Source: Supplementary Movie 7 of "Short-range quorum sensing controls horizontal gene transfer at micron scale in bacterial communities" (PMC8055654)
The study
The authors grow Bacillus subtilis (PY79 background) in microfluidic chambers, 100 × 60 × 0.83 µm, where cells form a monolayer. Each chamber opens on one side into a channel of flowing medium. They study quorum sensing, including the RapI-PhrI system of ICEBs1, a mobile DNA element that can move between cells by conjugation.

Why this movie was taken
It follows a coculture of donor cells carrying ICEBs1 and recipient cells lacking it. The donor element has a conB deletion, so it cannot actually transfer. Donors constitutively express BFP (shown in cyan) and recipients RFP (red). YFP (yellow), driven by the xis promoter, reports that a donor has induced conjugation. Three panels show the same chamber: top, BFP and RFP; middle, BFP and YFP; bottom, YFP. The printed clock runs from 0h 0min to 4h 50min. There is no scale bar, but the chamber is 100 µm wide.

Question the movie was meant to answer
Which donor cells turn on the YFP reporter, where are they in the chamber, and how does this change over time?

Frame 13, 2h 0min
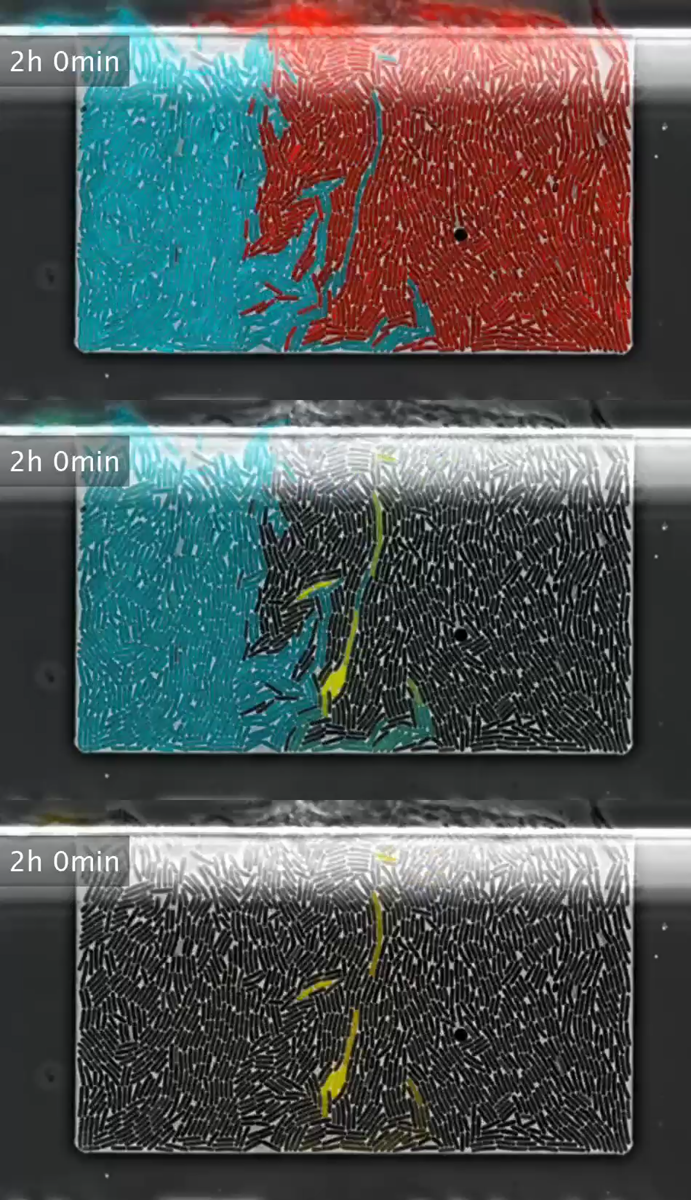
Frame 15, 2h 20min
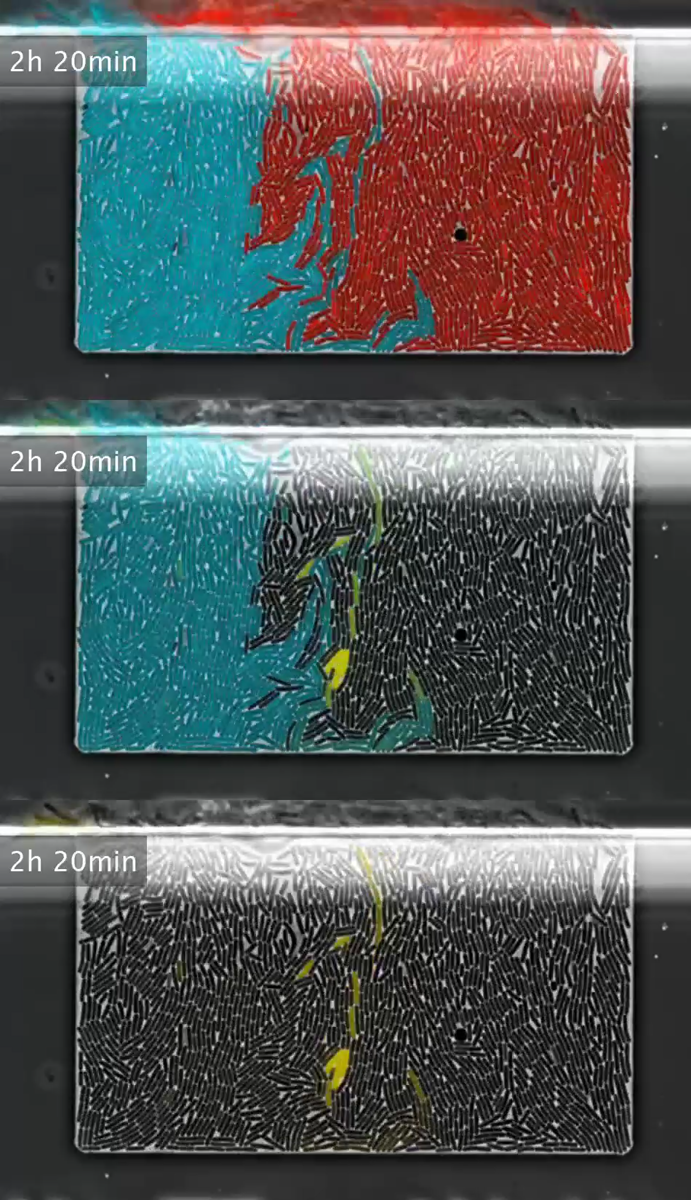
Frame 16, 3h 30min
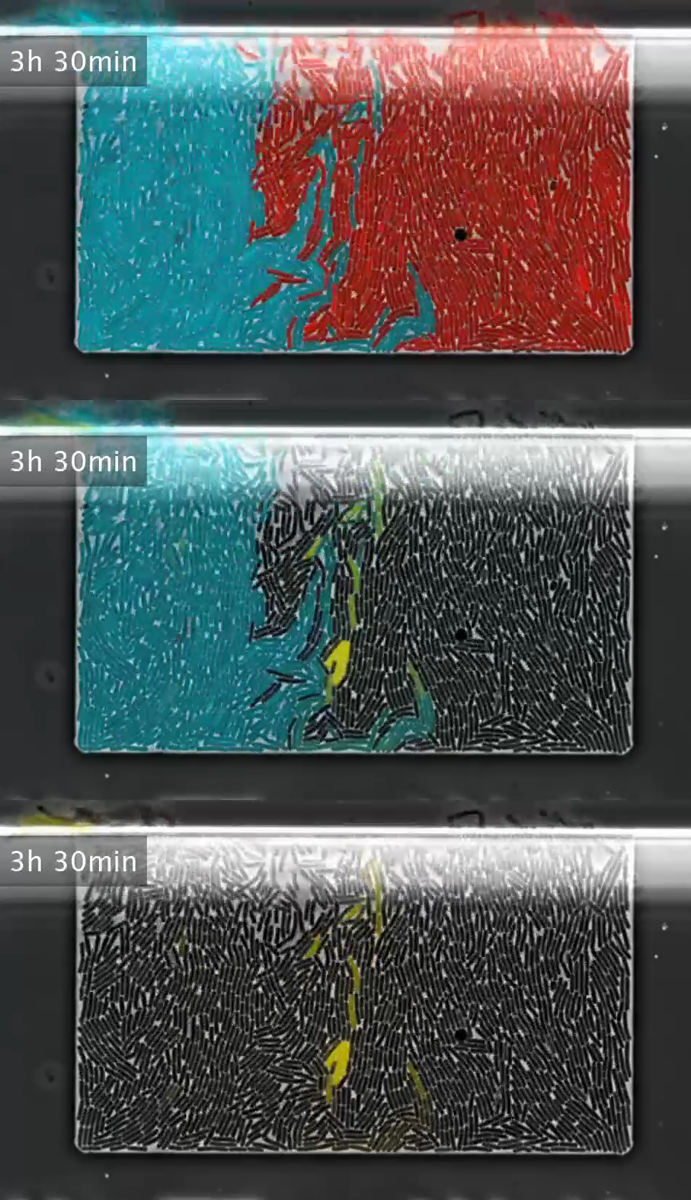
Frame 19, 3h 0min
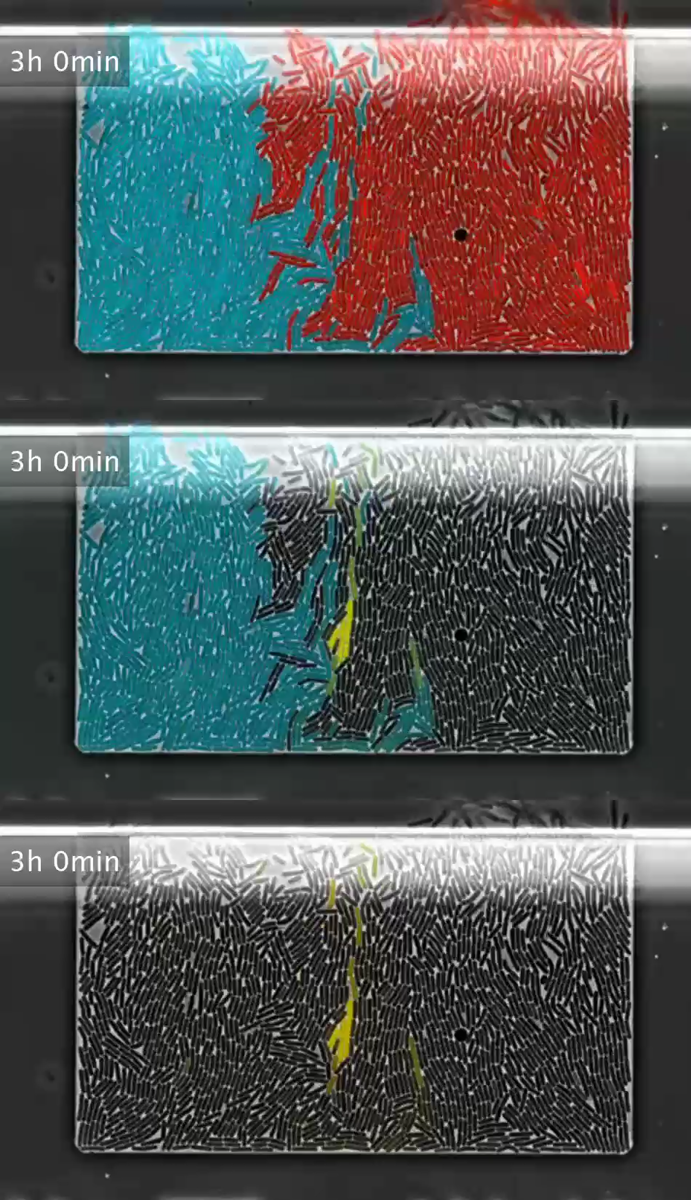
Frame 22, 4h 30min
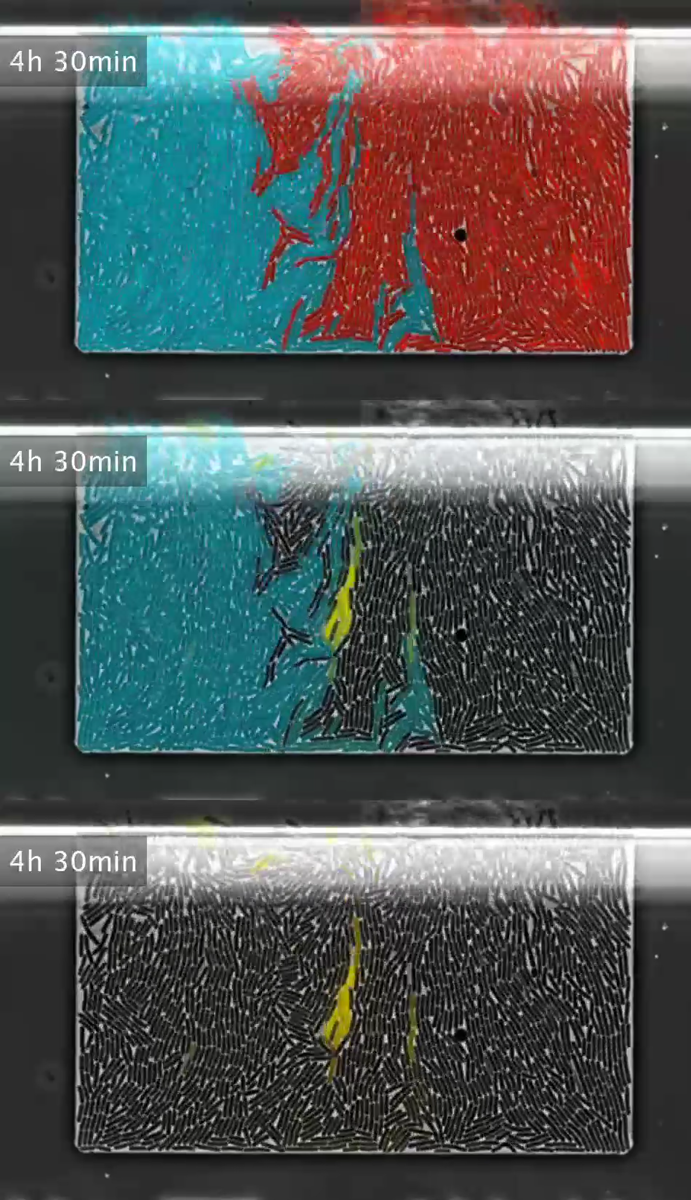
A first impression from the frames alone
Induced donors stay strongly on although donors become about half their neighbourhood. The frames show the clump staying by far the brightest YFP source while it grows, forks and moves outward for most of two hours. Uninduced donors sit beside and behind it. Growth should dilute a stable reporter severalfold per few doublings, so sustained brightness implies continued xis expression. A purely instantaneous readout of nearby PhrI would predict fading as kin accumulate. Inference: induction may be hysteretic, for example because ImmR depletion or replication of the excised element keeps the on state, or induced donors may release or import less PhrI. The signal is near the display ceiling, so some decline could be hidden.

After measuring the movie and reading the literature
Clipped display hides fading in induced donor clump
In one movie, one clump of gene-transfer-ready bacteria seems to stay fully switched on while relatives crowd it, but its yellow signal is at the display's upper limit and most of it later fades, so lasting activity is not shown.

The test that would settle this, unclipped YFP production per cell, could not be run. What follows concerns one clump in one display-scaled movie.

Donor cells with ICEBs1 turn on the xis reporter when few relatives surround them. The first reader saw an induced clump stay bright while donors came to make up about half its neighbourhood, and suggested that induction may be locked on.

The scene is real. The clump is the largest bright patch in 12 of 12 frames from 13 to 24, and recipients within the authors' 4.2 µm neighbourhood fall from 0.71 to 0.52. Frames are evenly 10 min apart; the jumping clock is an hour-rounding fault.

The brightness claim is weaker. Interior pixels pile up at a common top value to about frame 21, so changes above it are invisible. Outward flow gives a doubling of about 105 min, only 2.1-fold over the window. Following the same material, core mean yellow goes 152, 133, 112 at frames 13, 21, 24. From frame 19 it falls at roughly 0.5-0.9 of the growth rate. Over frames 21-24, 4 of 5 material bins fall at about the growth rate; the outermost barely changes. Cyan is steady.

Several measurements go the other way. The outer bins stay clipped to frame 23, the separated front piece brightens slightly, displayed core total rises, and the rear tail's fading slows late. Partial continued production fits these.

One back-wall cluster in the same movie shows what dilution looks like: 4.5-fold growth, 4.6-fold dimming, similar start and end totals. One forward strand fades at nearly the dilution rate at 87-95% recipients, then levels off. A hand-tuned sketch shows that enough hidden YFP could exist to look constant for this long; it does not prove it.

The reporter sits at amyE, outside the element, so element copies do not add reporter copies. Movie 6 looks similar by eye only.

The paper pools cells; its supplement warns that past cluster size can temporarily elevate response. Separating protein dilution from response memory is established in E. coli, and a kinetic delay of repression has been suggested for ICEBs1 clusters.

Seen: clump, neighbourhood change, ceiling, late partial fading. Untested: cause, hidden YFP, hysteresis. Nothing new is established; weak hysteresis in the outermost cells stays possible (about 8%).

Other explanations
1. Reduced but continuing production because the neighbourhood is still about half recipients. Not separable from the best explanation; about 25% as the sole account. For: late decline 0.5-0.9 of growth, clipped outer bins, rising displayed total; Fig. 4d gives non-zero induction at fraction 0.5.

2. Hysteresis or a locked ON state, about 10%. For: outside the clump 0 of about 40,000 donor pixels in frames 13-24 at recipient fraction 0.4-0.6 are bright, so history matters to the picture, though stable YFP alone gives that; outermost bins do not clearly fade. Against: full production would predict no fall, yet 4 of 5 bins fall; the 1 forward strand fades 152 -> 91 over frames 6-15 (1.67-fold against 1.84-fold expansion) at 87-95% recipients, though it then levels off.

3. Element replication raising reporter dose, <3%: reporter is Pxis-3xYFP at amyE, outside ICEBs1. Replication acting in trans is untested.

4. DNA-damage induction independent of PhrI, about 5%: proposed in the supplement for rare ON cells in large clusters; untested.

5. Induced donors release or import less PhrI, about 3%: untested; donors also carry IPTG-driven rapI-phrI.

6. Defocus or spliced frames: unlikely, given steady cyan, continuous frame differences and growth.

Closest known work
Nearest: PMC4177670 (opened at passages). E. coli lac in microfluidics: stable LacY-Venus falls mainly by dilution (half-life about 60 min), 'phenotypic memory', separated from 'response memory' (hysteresis after inducer removal). Same principle and confounder; different organism and circuit.

PMC9578413 (opened at passages): ICEBs1 clusters in biofilm stay active though crowded by element-carrying cells; the authors doubt PhrI repression matters there and suggest a kinetic delay. Same element; differs in using transconjugants and a transfer-competent element.

PMC9286271 (opened at passages): ICEclc in Pseudomonas, feedback-maintained ON/OFF state by single-cell time-lapse; different regulator and growth phase.

PMC8055654 (source, opened): neighbourhood dependence, with history named as a confounder for PlcR-PapR.

PMC8032392 and PMC6158512 (opened at passages): ICEBs1 frequency dependence; no lineage memory in the passages read. PMC7449403 (abstract only): ratiometric sensing by pCF10.

Left as new: nothing established; only an untested possibility in the clump's outermost cells.

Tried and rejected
Printed clock at face value (hour rounding). Thresholded clump area as growth (dimmed progeny leave the mask), replaced by template-matched expansion and material coordinates. Per-pixel correlation of recipient fraction with brightness: -0.43 (frame 15), 0.08 (19), 0.15 (22), 0.25 (24); sign changes because the dim forward strand lies in recipient-rich surroundings, so it supports neither reading. The production-switch sketch is not a fit: assumed production and stop time trade off. A claim that the rear tail fades at the dilution rate throughout was dropped: it falls at 0.9-2.0 of growth over frames 13-19 but slower or not at all afterwards.

